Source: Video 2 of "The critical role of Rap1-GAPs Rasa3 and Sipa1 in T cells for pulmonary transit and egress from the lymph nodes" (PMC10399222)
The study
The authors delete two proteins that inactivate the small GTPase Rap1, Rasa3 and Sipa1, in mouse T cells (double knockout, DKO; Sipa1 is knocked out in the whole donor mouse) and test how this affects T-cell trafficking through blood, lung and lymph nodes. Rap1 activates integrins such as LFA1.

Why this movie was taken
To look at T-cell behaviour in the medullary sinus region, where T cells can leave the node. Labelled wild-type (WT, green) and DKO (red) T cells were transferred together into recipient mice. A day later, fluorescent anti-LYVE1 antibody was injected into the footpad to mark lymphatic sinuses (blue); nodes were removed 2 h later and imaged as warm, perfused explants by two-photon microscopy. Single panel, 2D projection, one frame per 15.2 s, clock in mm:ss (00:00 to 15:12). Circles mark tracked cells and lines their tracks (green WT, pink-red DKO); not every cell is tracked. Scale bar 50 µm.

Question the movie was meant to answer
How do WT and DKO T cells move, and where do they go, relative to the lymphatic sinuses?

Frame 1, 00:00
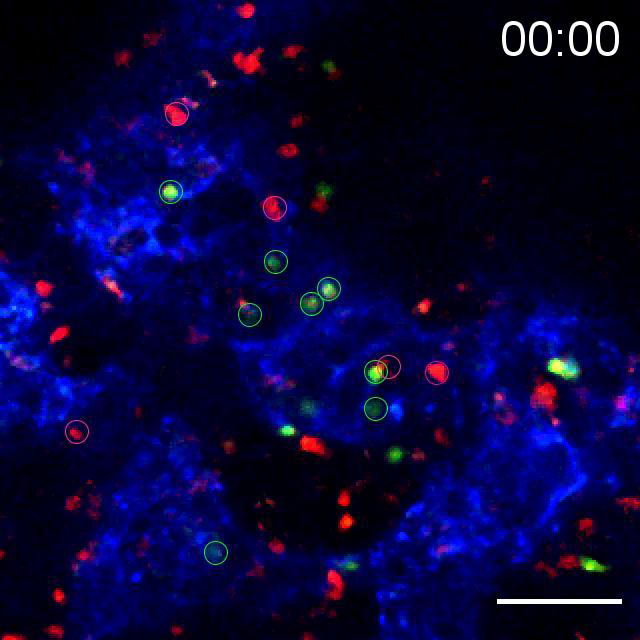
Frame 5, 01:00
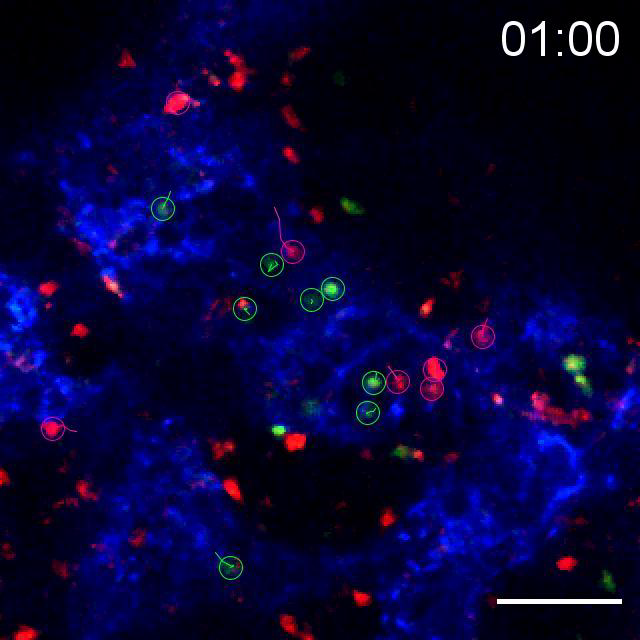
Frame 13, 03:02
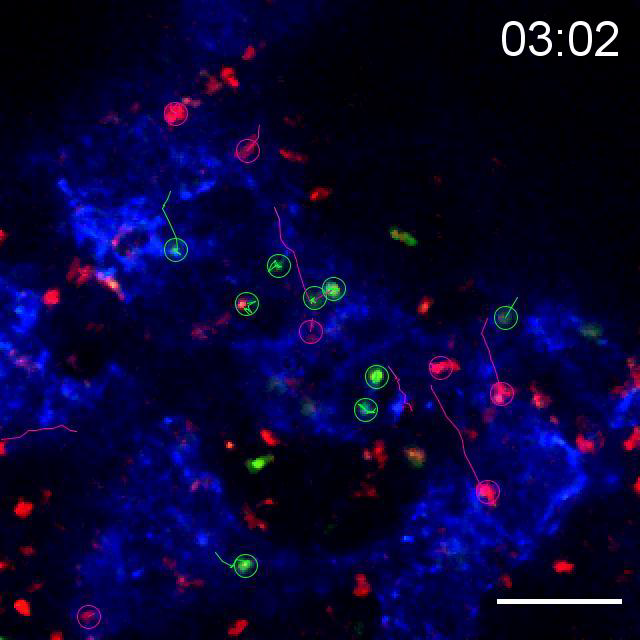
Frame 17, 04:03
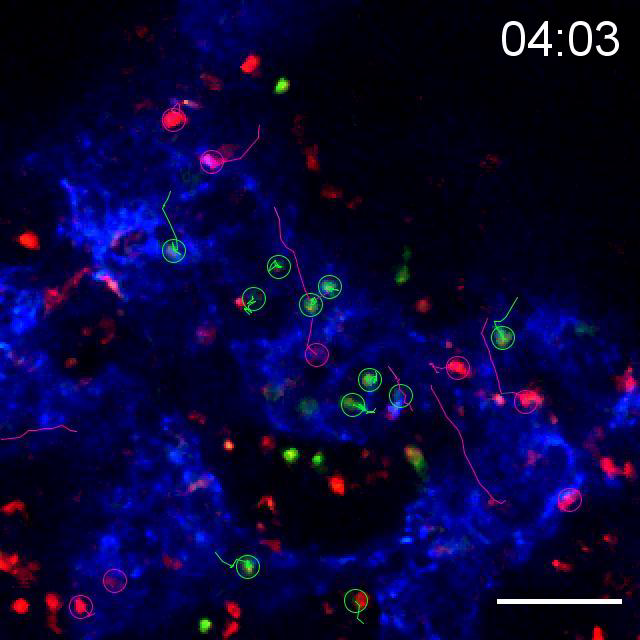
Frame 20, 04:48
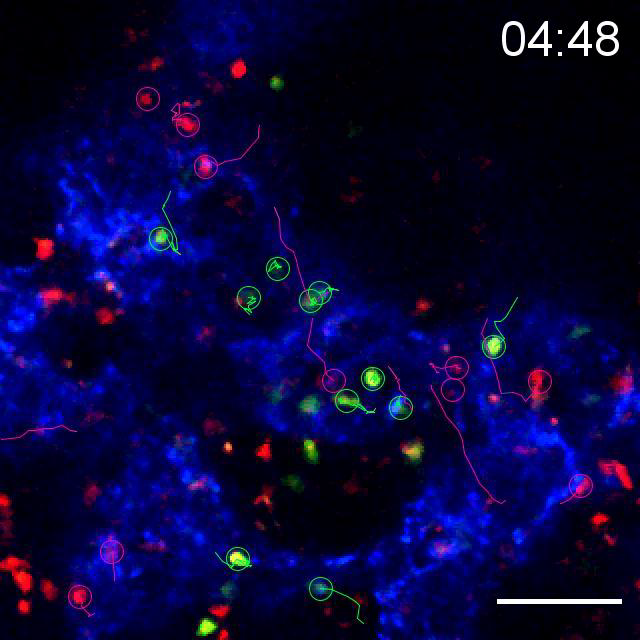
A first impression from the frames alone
Uncircled DKO cells look concentrated outside LYVE1-rich territory while most long-dwelling WT cells lie over it. Seen: many DKO cells, mostly uncircled, sit in the enclosed LYVE1-poor cord, along its rim and in unlabelled tissue at the field margins. Most persistently parked WT cells overlie LYVE1-positive areas. The similar LYVE1 fractions in the summary came from circled, non-parked cells, so they may hide this. Inference: DKO cells could reach the exit region but enter or remain in sinuses less efficiently, piling up beside them. Exceptions exist in both genotypes, and projection cannot assign side of wall.

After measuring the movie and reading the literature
Normal T cells favour sinuses; mutants less so
In this one field a larger share of mutant than normal T cells lies outside the stained lymphatic sinuses, but uncircled cells of the two kinds hardly differ, so the gap comes mainly from normal cells that stay in the sinuses, which the paper already reports.

T cells leave a lymph node through LYVE1-lined sinuses. The first reader proposed that uncircled mutant (DKO) cells gather outside sinuses while resting WT cells lie over them.

Tests against it come first. Among uncircled cells, 773/1696 DKO cell-frames (46%) and 135/324 WT (42%) are off LYVE1 (p=0.78): uncircled WT cells do much the same. DKO are over LYVE1 in 63% of detections, about its area (60.5%), so they are not concentrated outside. Neither cord nor lower right is significant alone. The tests that would decide, 3D compartments in several nodes with dyes swapped, cannot be run on this projection, and Video 1 lacks LYVE1.

What remains is a difference in the whole population. Without the nearly empty dark upper right, 733/2132 DKO and 108/731 WT cell-frames are off LYVE1 (34% v 15%, p=0.024); with it, p=0.066. It survives bleed-through correction, detection cut-offs and removal of parked objects, but fades at LYVE1 cut-off 60 and reverses, not significantly, at 80. It is one field and a broken-track count (189 DKO, 37 WT).

Circles do select: circled cells are off LYVE1 in only 11% (DKO) and 5% (WT) of cell-frames, in line with the paper's statement that it tracked cells in sinuses. But 458/782 WT and 532/2228 DKO cell-frames are circled, so much of the gap is WT that dwell in the sinus, rather than DKO displaced from it.

The best reading is therefore the paper's: WT settle, DKO stay mobile. DKO are faster over LYVE1 (6.2 v 3.5 µm/min); in Fig 7G WT are mostly inside, DKO mostly at the border, and 5/16 v 1/16 return. Poor DKO entry is disfavoured by Fig 7D. Accumulation in the cord is seen as a rise from about 2 to 9-12 DKO, but its source is untested: strict crossings are 5 in and 3 out. That the dark oval is cord, and that Rap1 or LFA1 is the cause here, are inferences.

The source paper is the nearest work; return from sinus to parenchyma or cord is established. New is only the all-cell count and the sinus bias of circled cells. A local mutant pool in the medulla is possible (0.1), not shown. Low interest.

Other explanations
(1) One-field patchiness and choice of boundary (about 30%). For: 37 broken WT tracks, no zone significant alone, uncircled cells alike, difference lost at LYVE1 cut-off 60 and reversed at 80. Against: stable to detection cut-off, removal of parked objects, and same sign in each third of the movie.
(2) DKO linger in parenchyma while WT have drained, crossing unchanged (about 10%). For: Fig 6D, DKO:WT parenchymal density about 0.6 to 1.3 after entry block. Against: entry not blocked here; ratio not raised in dark upper right (1.9).
(3) Poorer sinus ENTRY by DKO (about 5%). Against: Fig 7D, equal sinus/parenchyma ratio (5 nodes, 2 mice, n.s.), more S1P chemotaxis. That test is small and not stated to be medullary.
(4) LYVE1 bleed into green: contributes; 247/1079 green objects were crosstalk, removal lowers WT over LYVE1 from 84% to 80%. Static red debris in the cord: gap survives removal of parked objects.
(5) Double DKO input (Fig 7E): explains red abundance, not a ratio that varies by zone.
(6) Dark oval is an unstained lumen: not excluded; DKO there crawl at a median 6-7 µm/min, and common flow was not measured.

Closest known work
PMC10399222 (opened; source) is nearest: same movie; WT stay in sinus, DKO at border or returning; sections show equal sinus/parenchyma ratio. Left over as new: only an all-cell count in one field, and the fact that circled cells are a sinus-biased sample. PMC6446103 (opened): cites return from sinus to parenchyma and entry of lymph-borne lymphocytes to medullary cords as known; no Rap1. PMC10452152 (opened): ICAM-1 on sinus endothelium, LFA-1/ICAM-1 needed to enter nodes from lymph; no Rap1-GAP. PMC8377255 (opened): review of PI3K, LFA-1, retention and egress; RASA3 in platelets. The Rasa3 T-cell study (source ref 33) was not found in the searchable set, so not read.

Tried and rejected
Raw green as WT: rejected, 23% crosstalk. First ring detector on every fifth frame (uncircled over LYVE1 59% DKO v 63-65% WT): replaced by a whole-movie detector, same answer. LYVE1 cut-offs 20-80 and four detection cut-offs tried. Net DKO flow into the cord (11 v 6): withdrawn after the stricter rule gave 5 v 3. Not possible here: lumen/lining/cord in 3D, other fields or mice, dye swap, whole-node ratio. Conditioning on uncircled is itself a selection, as sinus WT are preferentially circled, so it weakens but does not refute the all-cell difference.

